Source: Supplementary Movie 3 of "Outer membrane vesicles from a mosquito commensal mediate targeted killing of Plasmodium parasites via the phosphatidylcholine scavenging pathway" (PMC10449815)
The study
The authors work with Serratia ureilytica Su_YN1, a bacterium from the mosquito gut. They collect the outer membrane vesicles (OMVs) it releases and test whether and how these, and a lipase the bacterium secretes (AmLip), act on malaria parasites.

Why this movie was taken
It is live tracking of asexual blood-stage Plasmodium falciparum 3D7 cultured in red blood cells, together with 100 µg/ml purified OMVs from wild-type Su_YN1. A companion movie uses OMVs from a strain lacking AmLip. The methods describe OMVs stained with DiI (red) and an inverted confocal microscope, but the first and last frames are grey, bright-field-like, with no red visible. Single panel; which cells are infected is not labelled. The methods give 30 s intervals for 10 min; the file has many more distinct frames, so its timing is unsure, and no clock is printed. Scale bar 7.5 µm. The writing at top right is a video-editor watermark.

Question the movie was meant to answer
Does anything change in the parasites and the red blood cells while they are with these vesicles, and if so, what and where?

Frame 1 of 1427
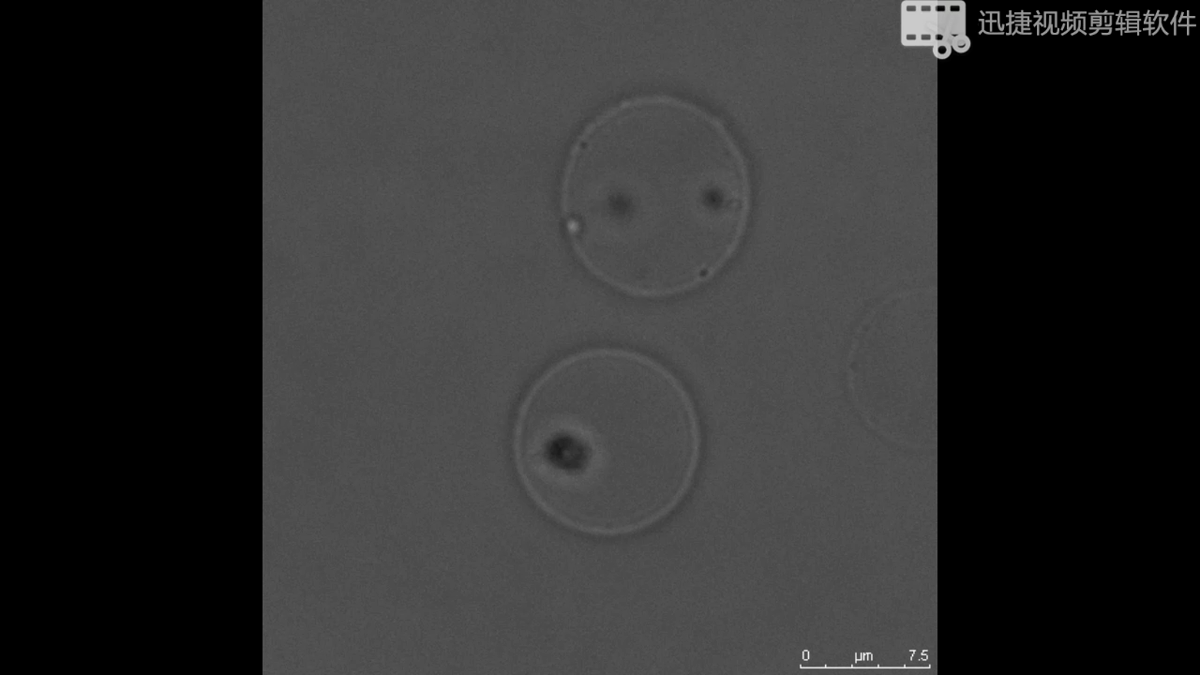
Two red blood cells lie in the field with a third at its edge, in a culture of asexual *Plasmodium falciparum*. Inside a red cell, the parasite lives within a parasitophorous vacuole, takes up haemoglobin and digests it in its food vacuole, and locks the toxic haem into dark haemozoin crystals. Its survival depends on its own membranes, the vacuole membrane and the host membrane, all of which are lipid barriers. The *Serratia* OMVs are being tested as carriers that could bring bacterial cargo, including the lipase AmLip, to these cells. Single vesicles are generally too small to resolve here, and no DiI signal is visible.

At this point both central red cells have continuous, round outlines. The lower one holds a compact, off-centre dark body with a paler surround, probably a pigment-bearing trophozoite or later stage. The upper cell contains two smaller, softer dark bodies, perhaps two parasites, though neither is labelled. Small dark dots and one bright bead sit at its rim; they could be membrane bumps, debris or vesicle clumps.

Both cells are pale, without an obvious central dimple, and about 10.5 to 11 µm wide by the scale bar, more than the usual 7 to 8 µm of a red cell disc. They may already be flattened, swollen or depleted of haemoglobin, so this frame may not show an untreated state.

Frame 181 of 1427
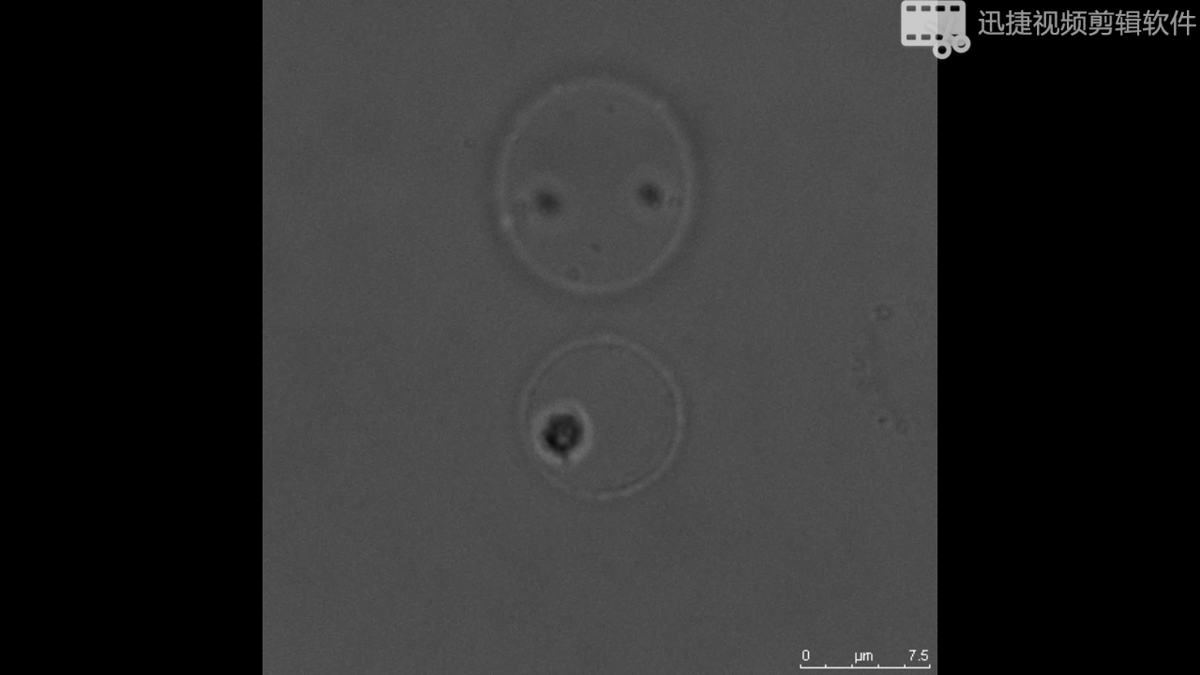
The two central red cells are changing in opposite directions: the lower is probably losing membrane or volume, while the upper spreads. The lower outline holds until about frame 45, shrinks from about 10.5 to 9.3 µm, then levels off, while its rim becomes fainter and finely beaded. AmLip attack on host lipids, or shedding of membrane as small vesicles, could do this. However, a focal shift away from this cell's equator would give the same shrinkage, and it is supported by the sharper parasite with its brighter halo.

The upper cell widens by about 0.5 µm in both directions, and its two dark bodies move apart from about 5.4 to 6.0 µm. That separation does not depend on how sharp the rim is, so real swelling or flattening is likely, although the bodies are free to move. The neighbours therefore show no uniform response.

The parasite in the lower cell stays compact and dark, with no sign of breaking up, but shifts within its host. This mobility fits a fluid, possibly haemoglobin-poor interior.

The third cell loses its visible outline by about frame 30, and small rings and grains later appear there. They may be membrane remnants after lysis, or particles on a cell now out of focus; no rupture is visible.

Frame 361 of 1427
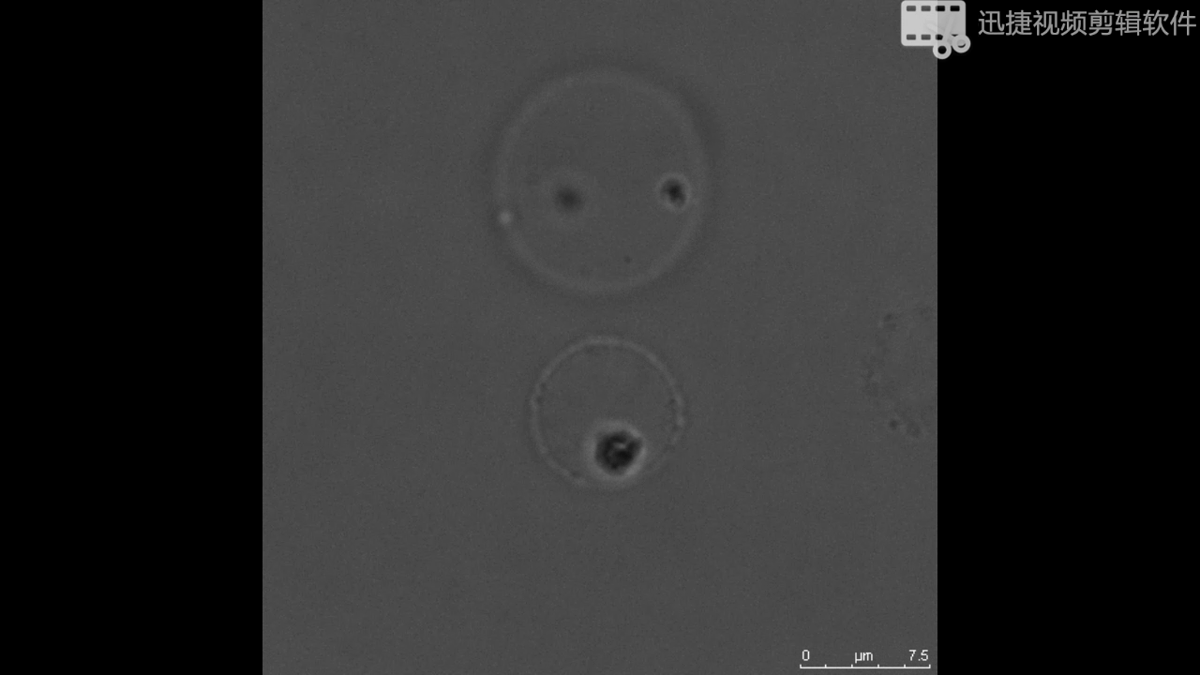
The lower red cell now carries discrete dark grains along its membrane, the clearest host-side change so far. They could be membrane buds, attached OMV clusters or parasite-built Maurer's clefts under the host membrane; no DiI signal separates these. Its rim fades, then returns crisp but beaded, while its width falls further, from about 9.4 to 8.8 µm. The renewed contrast favours an intact, perhaps shrinking membrane over progressive dissolution, though focus can still affect the size.

The third cell shows a similar grain-studded outline that reappears before fading again, so my earlier suggestion of remnants after lysis is weakened. The upper cell goes on widening by roughly 0.5 µm and its two bodies edge further apart, to about 6.2 µm, so it is probably still spreading or swelling, although rim blur inflates its apparent size.

The parasite in the lower cell moves along the host edge early, then slows; its interior looks mottled, but it stays compact and keeps its size. In the upper cell, one body sharpens into a dark, haloed granule, probably pigment, while the other stays blurred, so the two lie at different depths. Neither visibly breaks up.

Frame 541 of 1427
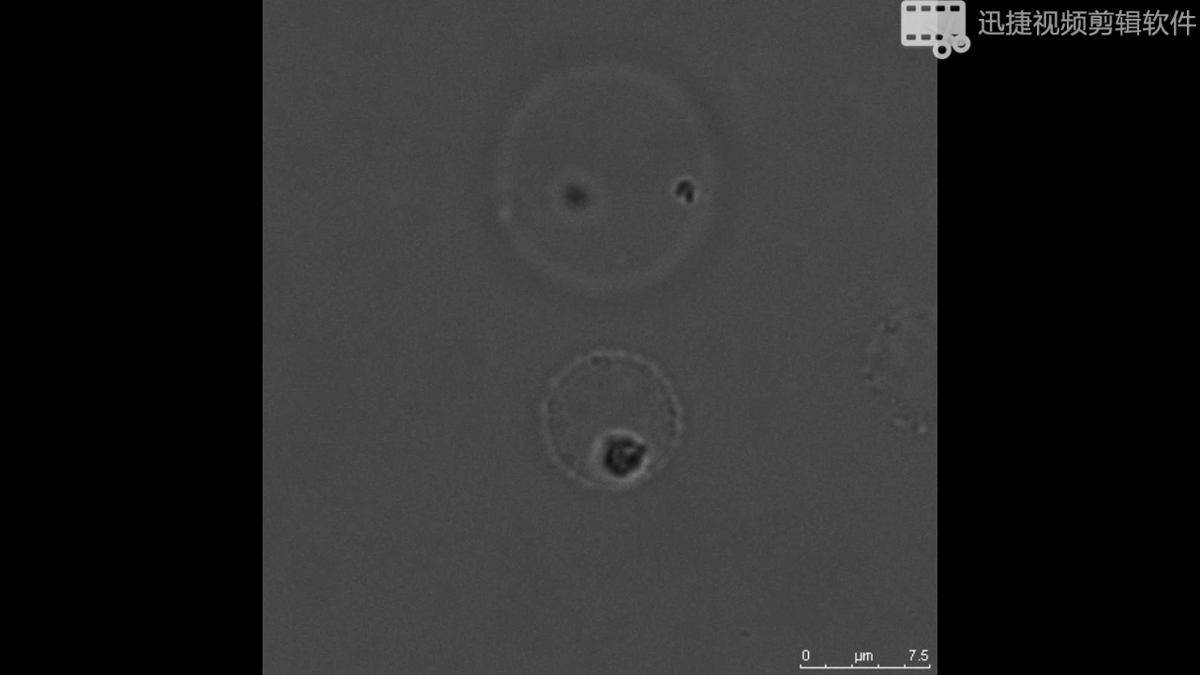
The lower red cell continues to contract slowly while its membrane roughens, which fits shedding of lipid as small buds or gathering of membrane into bumps. Its width falls from about 8.8 to 8.2 µm without a sudden step, its rim becomes scalloped, and more dark grains line the inner side. That is roughly 14% less projected area. A sphere this wide would need far more than the roughly 140 µm² of membrane in an ordinary red cell, so the cell is probably flattened, and rounding up could shrink its outline without any lipid loss. The rim closes all the way round, so the cell shows no rupture.

The upper cell does the reverse. Its rim blurs and spreads a little more, by about 0.3 µm, while its two bodies settle about 6.3 µm apart, so its expansion is slowing. Focal drift remains a rival for the lower cell, because a section nearer the glass would look smaller and grainier.

The parasite in the lower cell stays beside the membrane at a similar size, but its outline becomes more angular, with a pale crescent on one side. It may be rotating or deforming, perhaps as its vacuole loosens, but it is not breaking up. In the upper cell, the sharp granule resolves into a lobed cluster, probably clumped haemozoin turning or coming into focus.

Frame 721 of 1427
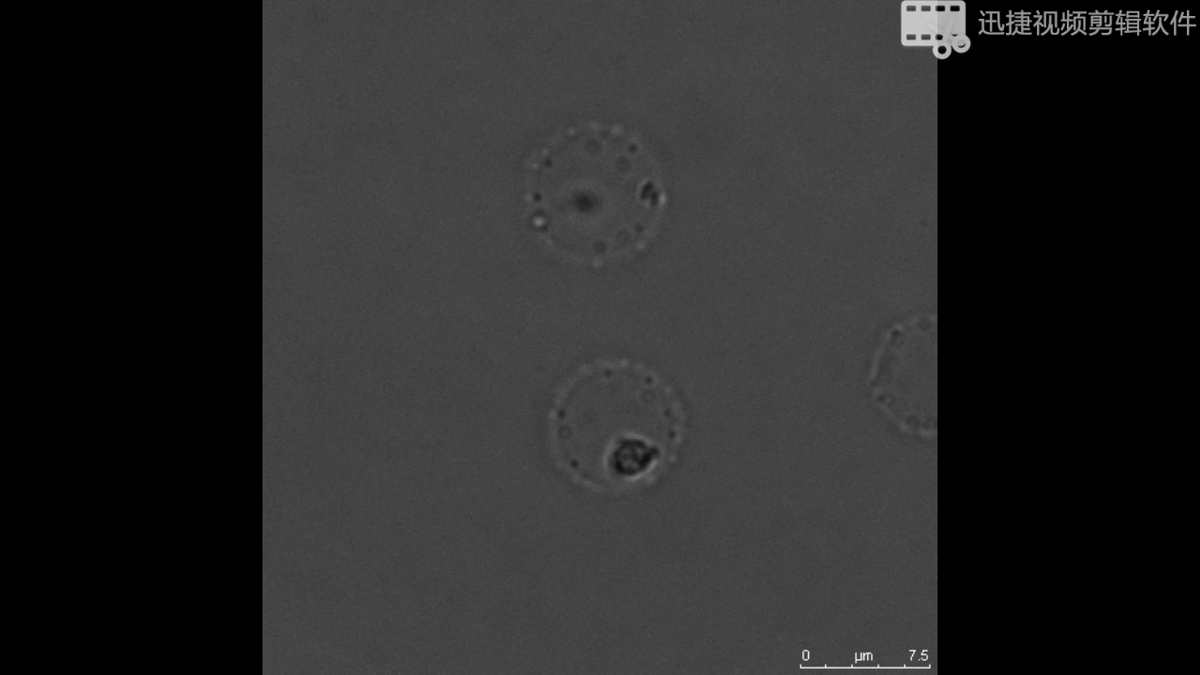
The upper red cell stops spreading, abruptly contracts and breaks out in evenly spaced knobs, so its membrane is probably crenating into an echinocyte-like form. The change starts near frame 560: about a seventh of the width goes within some 20 frames, then the contraction slows, taking the outline from about 13 to 8.2 µm as the smooth, blurred rim becomes beaded. The distance between its two dark bodies also falls, from about 6.3 to 3.8 µm, as the pigment-like granule and rim bead move inward with the edge. The lower cell's rim and parasite stay equally sharp through the sudden step, so a focal shift of the whole field cannot explain it. A change in the upper cell's own height may exaggerate it, since its granule briefly changes contrast. The switch suggests that this membrane gave way at its own threshold, perhaps once enough new lipid had built up in its outer leaflet.

In other studies, the lysolipid lysophosphatidylcholine turns red cells into echinocytes that shed vesicles and membrane area (PMC6494803), and shrinks their projected area (PMC3610737). AmLip could release such products, but contact with glass can also cause crenation.

The other two red cells show similar, coarser knobs, making surface bumps or buds likelier than Maurer's clefts. The lower one narrows only slightly, to about 7.8 µm. All outlines remain closed, and the parasites stay compact, so the clear change is in the host membrane.

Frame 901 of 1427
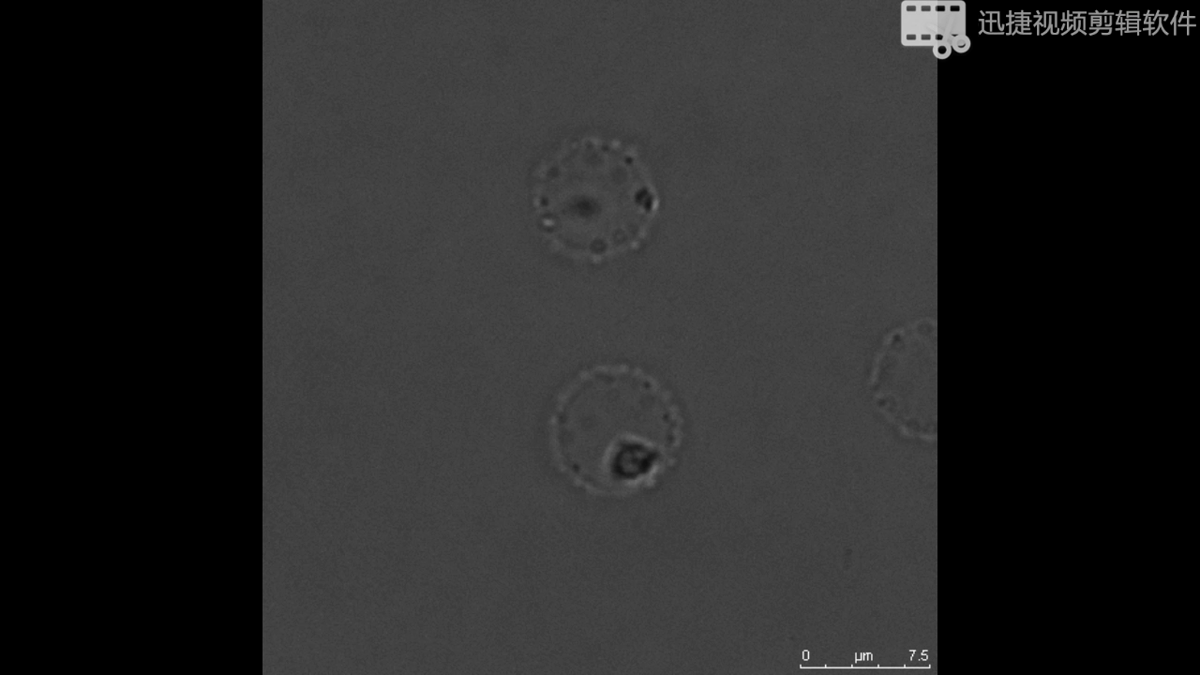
The upper red cell finishes drawing in, from about 8.2 to 7.2 µm, probably as membrane that was spread flat gathers into a thicker, knobbed body. The contraction slows throughout and has nearly ended by about frame 865. Its pigment granule and bright bead ride inward with the rim, and its two dark bodies close from about 3.8 to 3.5 µm apart, so the cell itself is contracting. The lower cell barely narrows, to about 7.6 µm, and the third holds its size while its surface bumps rearrange.

Even now, a sphere as wide as either central cell would need more than the roughly 140 µm² of membrane usual for a red cell, so both are probably still somewhat flattened. Rounding up could therefore account for much of the shrinkage without lipid loss. In models of this shape change, discs become crenated at constant membrane area and volume (PMC6474605). AmLip products could drive it by crenating the membrane, but no buds are seen leaving.

The lower parasite stays angular within a wider pale surround, possibly turning or separating from its host's cytoplasm. It remains compact, and every visible rim stays closed.

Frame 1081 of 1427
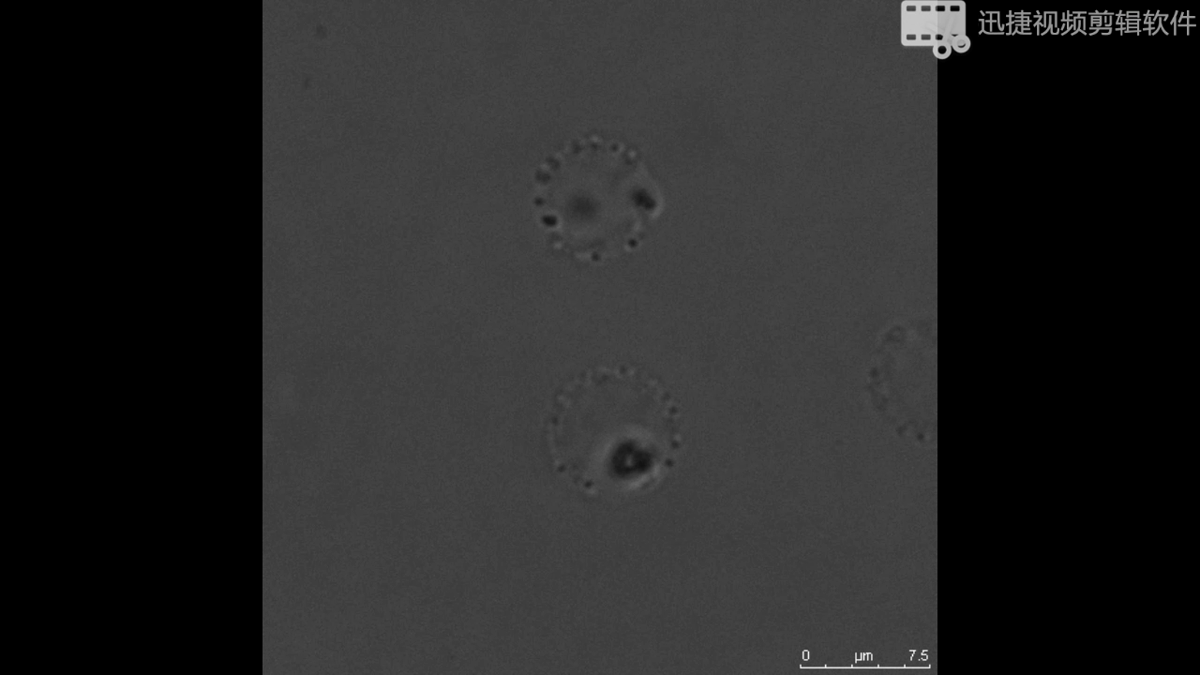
The red cells have stopped contracting, and their membranes now probably hold a stable knobbed shape. The upper cell stays at about 7.2 to 7.4 µm, the lower at about 7.7, and the upper cell's two dark bodies remain about 3.5 µm apart. Outward bending may have reached the limit set by the spectrin skeleton, or whatever drove it may be used up.

The knobs darken and the line between them fades, but the upper cell's bright bead turns dark in place while the parasites blur, so this is mainly a focus change, not membrane dissolving. Because this shift barely alters cell width, it supports the earlier contraction as real. The knobs keep their ring arrangement, so the membrane or its skeleton probably still links them.

Beside its pigment granule, the upper cell's membrane becomes more tented, with a straight flank, as if stretched over a stiff body. The lower parasite stays compact; its broader halo is probably optical, which weakens my suggestion that it was separating from its host's cytoplasm.

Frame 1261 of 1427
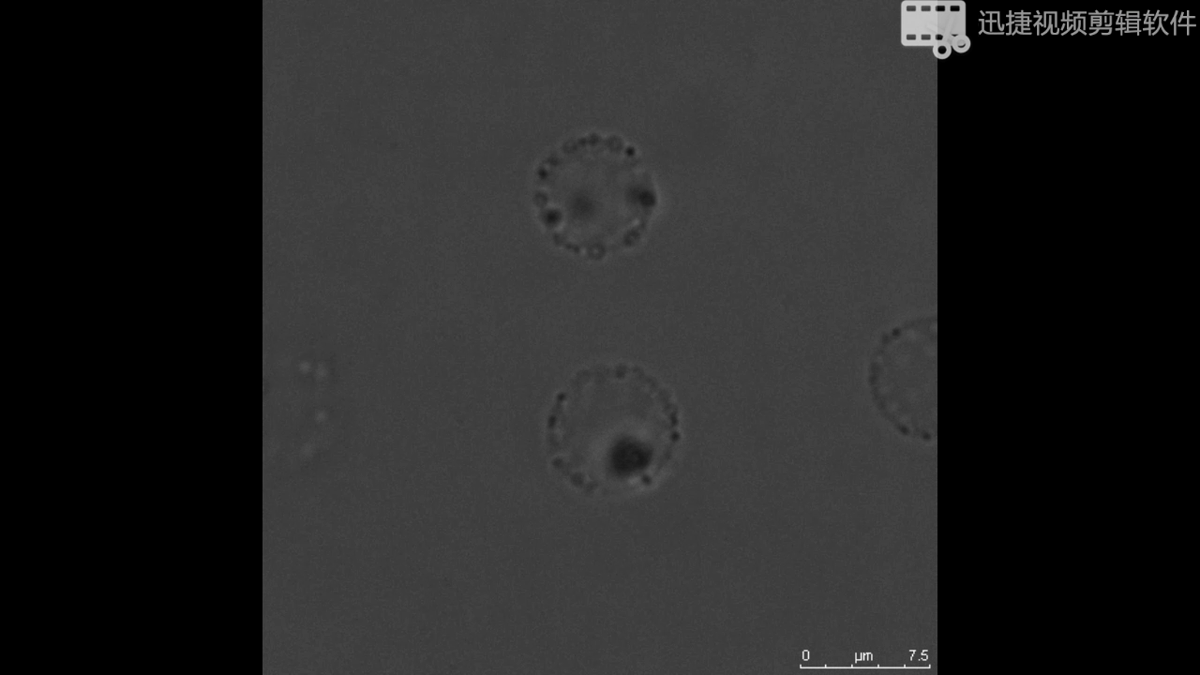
The red cells hold their contracted, knobbed shape, so their membranes have probably settled at a limit rather than continuing to dissolve. The lower cell stays near 7.6 µm and the upper near 7.0 to 7.3 µm, with its two dark bodies still about 3.5 µm apart. The line between knobs returns, clearest in the third cell, confirming that its earlier fading was not membrane loss.

Several knobs now look like small rings with pale centres, as rounded membrane buds still attached to the cell would, though defocus can also make rings. No bud is seen detaching. The upper cell's tented flank rounds off beside its granule, so the stiff-body stretching I proposed was transient or optical.

A faint cluster of bright spots comes and goes at the field's far edge, possibly a floating knobbed cell. If so, ongoing glass contact would not be needed to maintain knobs.

The lower parasite blurs but stays compact; parasite damage remains unshown.

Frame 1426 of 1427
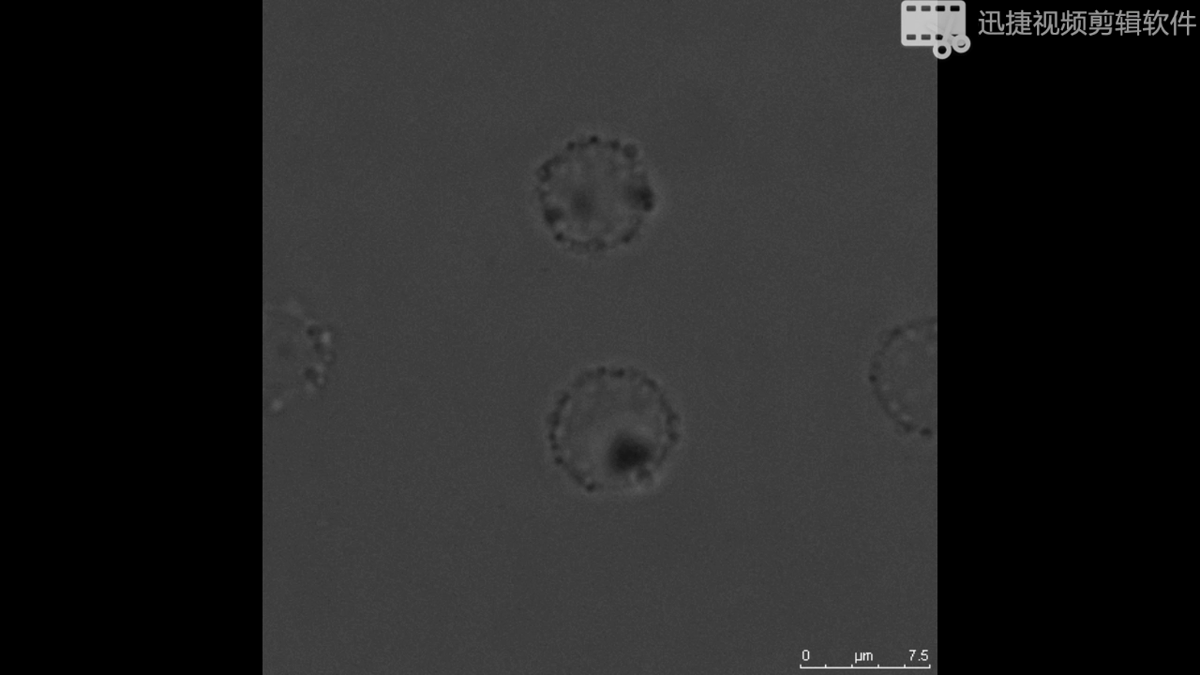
The knobbed membrane is now clearly not confined to settled cells: the faint bright cluster at the field's edge resolves into a fourth red cell, about 6 to 6.5 µm wide, which drifts through and partly out of view. Its knobs travel with it while changing in focus and arrangement, as bumps attached to a tilting or rolling cell would. Continuous glass contact is therefore probably unnecessary to keep knobs, although earlier contact could have started them. It shows no compact pigment body, so an infected host may not be required, but a young or out-of-focus parasite could be missed.

The settled cells largely hold their form, the lower near 7.5 µm and the upper perhaps tightening slightly to 6.8 µm. Their rims remain closed, and the parasites blur without fragmenting. Overall, the host membrane visibly contracts and becomes knobbed, consistent with lipid attack by AmLip. In the companion movie with AmLip-lacking OMVs, the single red cell in view stays smooth and near 7.5 µm throughout. That supports a role for AmLip, but one cell, already smaller at the start, cannot establish it. Parasite killing is not shown.

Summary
Inside a red cell, *P. falciparum* digests haemoglobin, stores the haem as haemozoin, and depends on its host's membrane. OMVs could deliver AmLip there, but neither delivery nor lipase activity is visible.

At frame 1 the central cells have mostly smooth outlines about 10.5 to 11 µm across, and dark, probably pigmented, parasite bodies. The lower cell starts to shrink near frame 45 and by frame 361 has narrowed to about 9 µm with a grainy rim; the third cell is also grain-studded. The upper cell instead widens until about frame 541, to nearly 13 µm with rim blur, while its two bodies move apart from about 5.4 to 6.3 µm. Near frame 560 it abruptly contracts, reaching about 8 µm and a knobbed rim by frame 721. From about frame 865 size and knobs largely hold, ending near 7.5 µm (lower) and 6.8 µm (upper). A fourth knobbed cell has drifted in by the end.

Crenation or attached membrane buds would fit, perhaps caused by lipase products in the outer leaflet; added lysophosphatidylcholine makes red cells crenate and lose membrane (PMC6494803). Focus changes exaggerate some sizes, but the upper cell's bodies close to about 3.5 µm, and its neighbour stays sharp through the sudden step. No rupture or bud release is seen. Real times are uncertain: the file holds roughly 400 distinct images, far more than 10 min at 30 s intervals would give.

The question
Partly. Yes, the red cells change: after the upper one first spreads, their outlines contract and their membranes become knobbed all round the rim (compare frames 1, 361, 541 and 721), and this persists through frames 1081 and 1426. The third cell, with no obvious parasite in view, also becomes knobbed.

The parasites change less clearly. The lower one moves to the host's edge by frame 361 and looks more angular by 721, then blurs; the upper bodies first separate, then come closer together. None visibly breaks up or leaves its host, and bright-field images cannot show whether they are alive.

In the companion movie with AmLip-lacking OMVs, one infected red cell stays smooth and near 7.5 µm, with no knobs. This fits a need for AmLip, but it is a single cell that starts smaller, and neither movie shows cells without OMVs. It is equally pale, so paleness alone does not mark lipase action.

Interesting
The cells change at different times and even in opposite directions: the third loses its smooth outline by about frame 30, the lower starts shrinking near 45, and the upper spreads until it flips near 560. This could reflect local vesicle dose or each membrane's lipid reserve, with a threshold before it gives way. I am fairly sure of the order, though blur may hide early knobs. Counting labelled OMVs per cell against knob onset would test it.

The starting cells look too large. Even a flat 11 µm disc needs about 190 µm² of membrane, against roughly 140 µm² normally, and the upper cell then widens further, so flattening alone cannot explain its size. Scale error, blur or added vesicle lipid are possible; I favour the first two for absolute size, but they do not explain the bodies moving apart. Calibrated z-stacks with a membrane dye would separate real area change from rounding, and a haemoglobin measurement would show whether these pale cells are ghosts.

The knobs stay roughly ring-like and persist, which could mean the spectrin skeleton anchors them. Confidence is low, because a single focal plane favours a ring. Labelled spectrin, and albumin to extract lysolipids and fatty acids, would test anchoring and reversibility.

